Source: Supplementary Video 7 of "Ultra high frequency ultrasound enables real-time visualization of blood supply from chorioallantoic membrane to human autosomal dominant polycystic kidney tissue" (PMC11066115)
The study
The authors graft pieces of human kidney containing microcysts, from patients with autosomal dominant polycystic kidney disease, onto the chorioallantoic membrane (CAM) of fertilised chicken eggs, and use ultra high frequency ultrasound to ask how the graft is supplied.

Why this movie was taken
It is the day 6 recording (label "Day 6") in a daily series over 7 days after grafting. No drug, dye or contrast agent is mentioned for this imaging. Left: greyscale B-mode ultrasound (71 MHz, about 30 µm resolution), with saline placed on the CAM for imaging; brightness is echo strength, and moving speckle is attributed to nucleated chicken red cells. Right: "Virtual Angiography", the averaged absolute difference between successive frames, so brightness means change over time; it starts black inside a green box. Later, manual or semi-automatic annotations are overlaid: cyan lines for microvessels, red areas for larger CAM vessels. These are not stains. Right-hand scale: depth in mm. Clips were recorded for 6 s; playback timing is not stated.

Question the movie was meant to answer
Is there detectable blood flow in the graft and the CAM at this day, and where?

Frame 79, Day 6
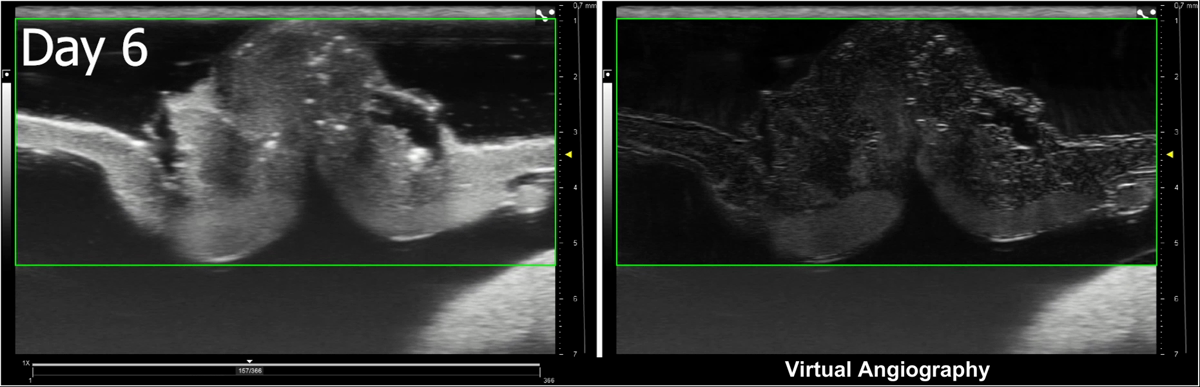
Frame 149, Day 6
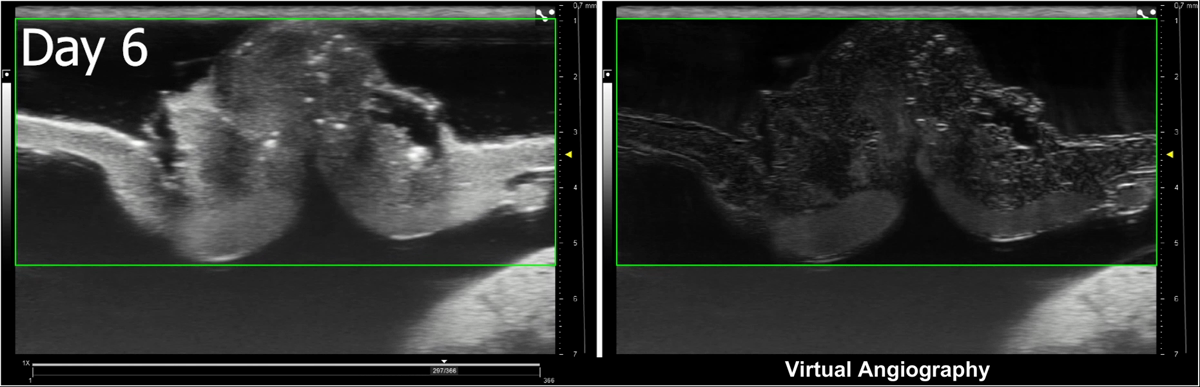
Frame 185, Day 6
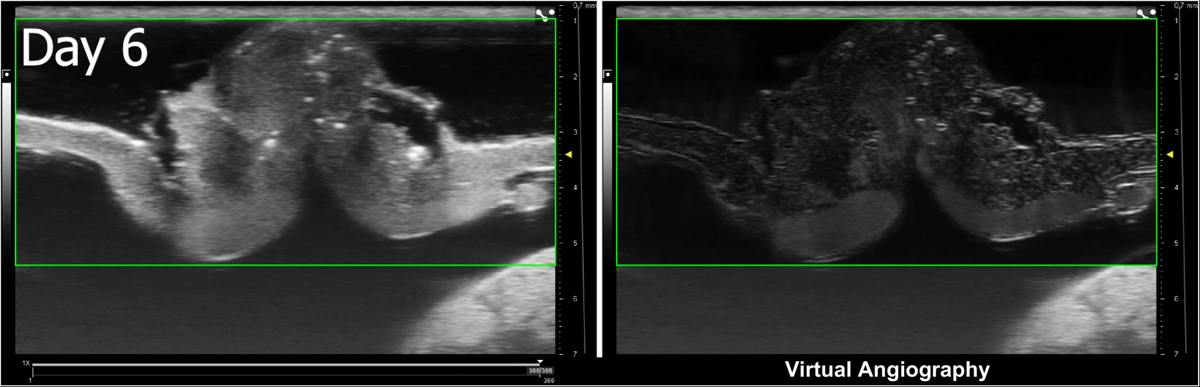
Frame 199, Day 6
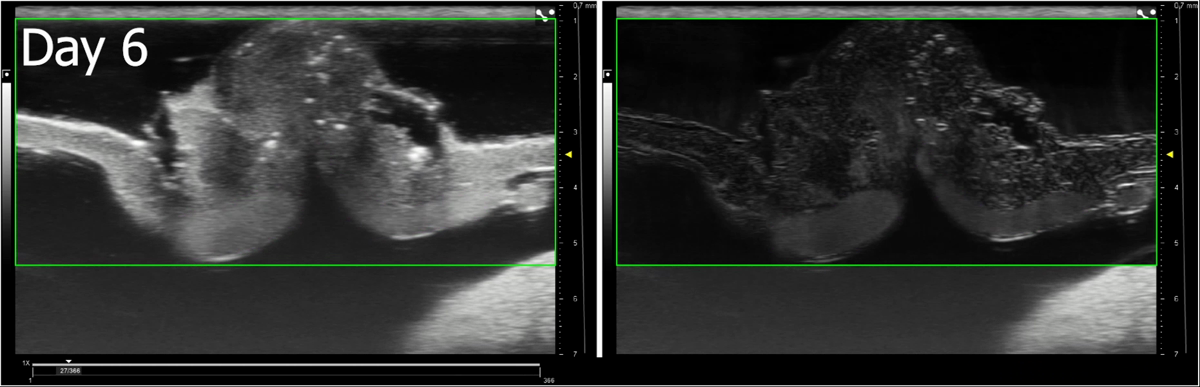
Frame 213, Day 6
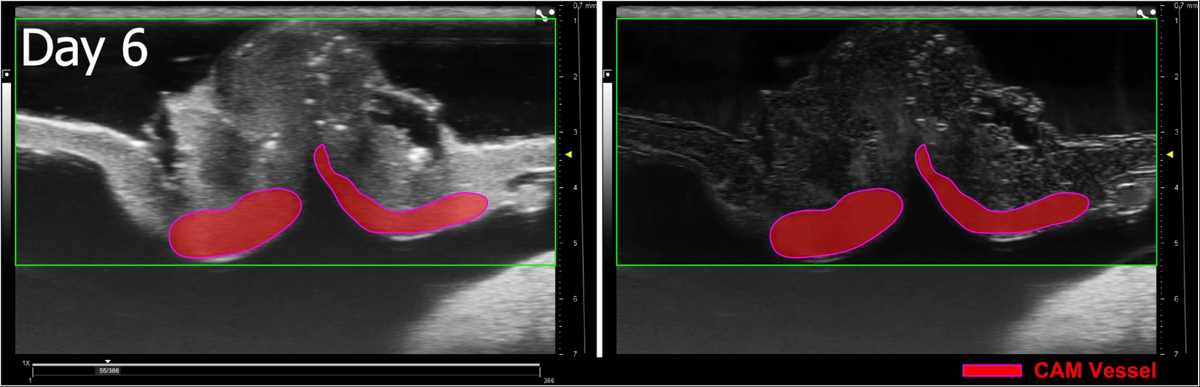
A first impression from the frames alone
A very large blood-filled compartment sits directly beneath the graft, possibly a dilated vein or blood lake. The smooth, sharply bounded signal holds throughout averaging and spans about 2.6 mm by 1 mm in section, bean-shaped with a blunt end toward the adjoining CAM. No comparably wide channel is visible continuing into the adjoining CAM in this plane. An oblique cut through a trunk could produce this, but so could local venous dilation from graft compression, remodelling driven by graft signals, or a haemorrhagic lake whose cells churn with the pulse without net through-flow. Speckle renewal shows scatterers moving, not that they travel through. The background does not explain the size.

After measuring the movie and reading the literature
Large vessel under graft probably host trunk
The large blood-filled shape under the day 6 kidney graft is real and is probably a normal large chick-membrane vessel cut lengthwise, as vessels nearly as wide appear on four of four other days examined, but it is the widest of the five and mild widening by the graft was not ruled out.

The deciding tests, a volume sweep, Doppler, and age-matched membrane without graft, cannot be run on these files, and speckle tracking gave no trustworthy flow direction. What follows is limited by that.

The first reader saw a very large blood-filled shape under the left lobe of the day 6 graft and suggested a dilated vein or blood lake. The shape is real. Segmented from raw ultrasound it is 2.65-2.69 mm long and about 0.9-1.0 mm wide, as stated. Its speckle renews almost completely between movie frames (correlation 0.17 against 0.66 in tissue). The movie replays one six-second clip three times, so this is one section of one recording.

Length depends on how the plane cuts a vessel, so width is the better measure. In four of four other graft movies opened, the widest annotated membrane vessel is 0.71-0.83 mm (days 1, 4, 5, 7), against 0.91 mm on day 6 (converted). There is no steady widening, and the 0.77 mm vessel of day 1 lies beside the graft. In the movie without a visible graft, a long blunt-ended profile also appears. Millimetre-scale trunks are normal later in incubation: the left allantoic artery is 2.11 mm at day 19, nearer the embryo.

The missing outlet has a likely, unproven explanation. On day 4, one of four other graft movies, the left bulge and right limb are one channel arching through the notch. On day 6 two limbs flank a similar notch, perhaps with the bend out of plane. That the days show one egg is an assumption.

Several results go against me. Day 6 is the widest of five. By my own segmentation it exceeds day 4 by more, 0.86-0.97 against 0.59-0.65 mm, and isolated graft-free vessels measure only 0.62-0.71 mm, three of three. Some distant annotated vessels are much smaller.

Against a stagnant lake, mid-bean correlation stays low at all eight pulse phases (0.16-0.20), near the day 4 trunk's mean (0.18-0.22). This is weak: the adjoining crescent vessel does vary with the pulse (0.18-0.50), and noise would also look flat.

The source paper marks the structure in Figure 3 as a larger membrane vessel but gives no calibre in the passages read. Only the width comparison is added here.

I conclude: an ordinary host trunk cut lengthwise or obliquely, about 77%; the same trunk mildly widened by the graft, about 16%; a lake, about 5%. Artery or vein, net flow and cause are untested.

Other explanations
1. The same trunk, locally dilated by graft compression or graft signals, about 0.16. FOR: day 6 widest of 5; 0.91 mm against 0.62-0.71 mm without a graft. AGAINST: no trend over days, uncontrolled planes, 0.77 mm vessel beside the graft on day 1. Untested: any cause.
2. Haemorrhagic lake without through-flow, about 0.05. FOR: blunt ends in one plane; net flow not shown. AGAINST: low speckle correlation at all 8 of 8 pulse phases mid-bean (0.16-0.20), like the day 4 trunk (mean 0.18-0.22); a continuous channel in 1 of 4 other graft movies. The phase test is weak: the neighbouring crescent vessel does swing with the pulse (0.18-0.50), so no clean reference exists, and noise would also look phase-flat.
3. Not a vessel (noise or fluid), about 0.02. FOR: fluid decorrelates too. AGAINST: sharp wall, about 3 times the brightness of fluid.
Artery versus vein: cannot tell; the 3.5 Hz pulse is shared by surrounding tissue.

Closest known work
Nearest: PMC11066115 (opened; source) marks this very structure as a larger CAM vessel. Left as new: only its measured width and the comparison between days.
PMC4568027 (opened at passages): left allantoic artery 2.11 mm, right 0.52 mm outside diameter at day 19. Same: calibre class of allantoic trunks. Differs: later age, nearer the embryo, microscope, no graft.
PMC6303259 (passages): CAM vessels look wider where flattened. Differs: small distal arterioles, no graft.
PMC10000919 (passages): high-frequency ultrasound shows vessels in and at the base of CAM tumour grafts. Differs: tumour; no trunk calibre in the passages read.
PMC13710809 (passages): 71 MHz freehand 3D sweep on CAM grafts, a method that could settle this.
PMC9330914 (search listing only): ADPKD tissue on CAM.

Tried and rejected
Speckle tracking for flow direction: on day 6, one of four bean windows (right end) and one of three crescent windows barely exceeded the 95% shuffled null at lag 1, none at lag 2. Day 7 windows exceeded it but the whole scene moves. No movie with known flow direction was available to validate it, so no direction is claimed.
Pulse spectra to call artery or vein: 3.5 Hz is stronger in tissue.
Decorrelation segmentation of day 7 fails through motion, so the authors' mask was used.
Automatic widths in the graft-free movie merge touching vessels (1.15-1.5 mm); only the three isolated profiles were used, from a movie of unstated egg age and not proven to be separate vessels.
Corrected from my first version: vessels without a graft are narrower, not equally wide; probabilities lowered; the phase test now carries its contrary crescent result. Movies of days 2 and 3 were not opened (limit of five), seen only in Figure 3.

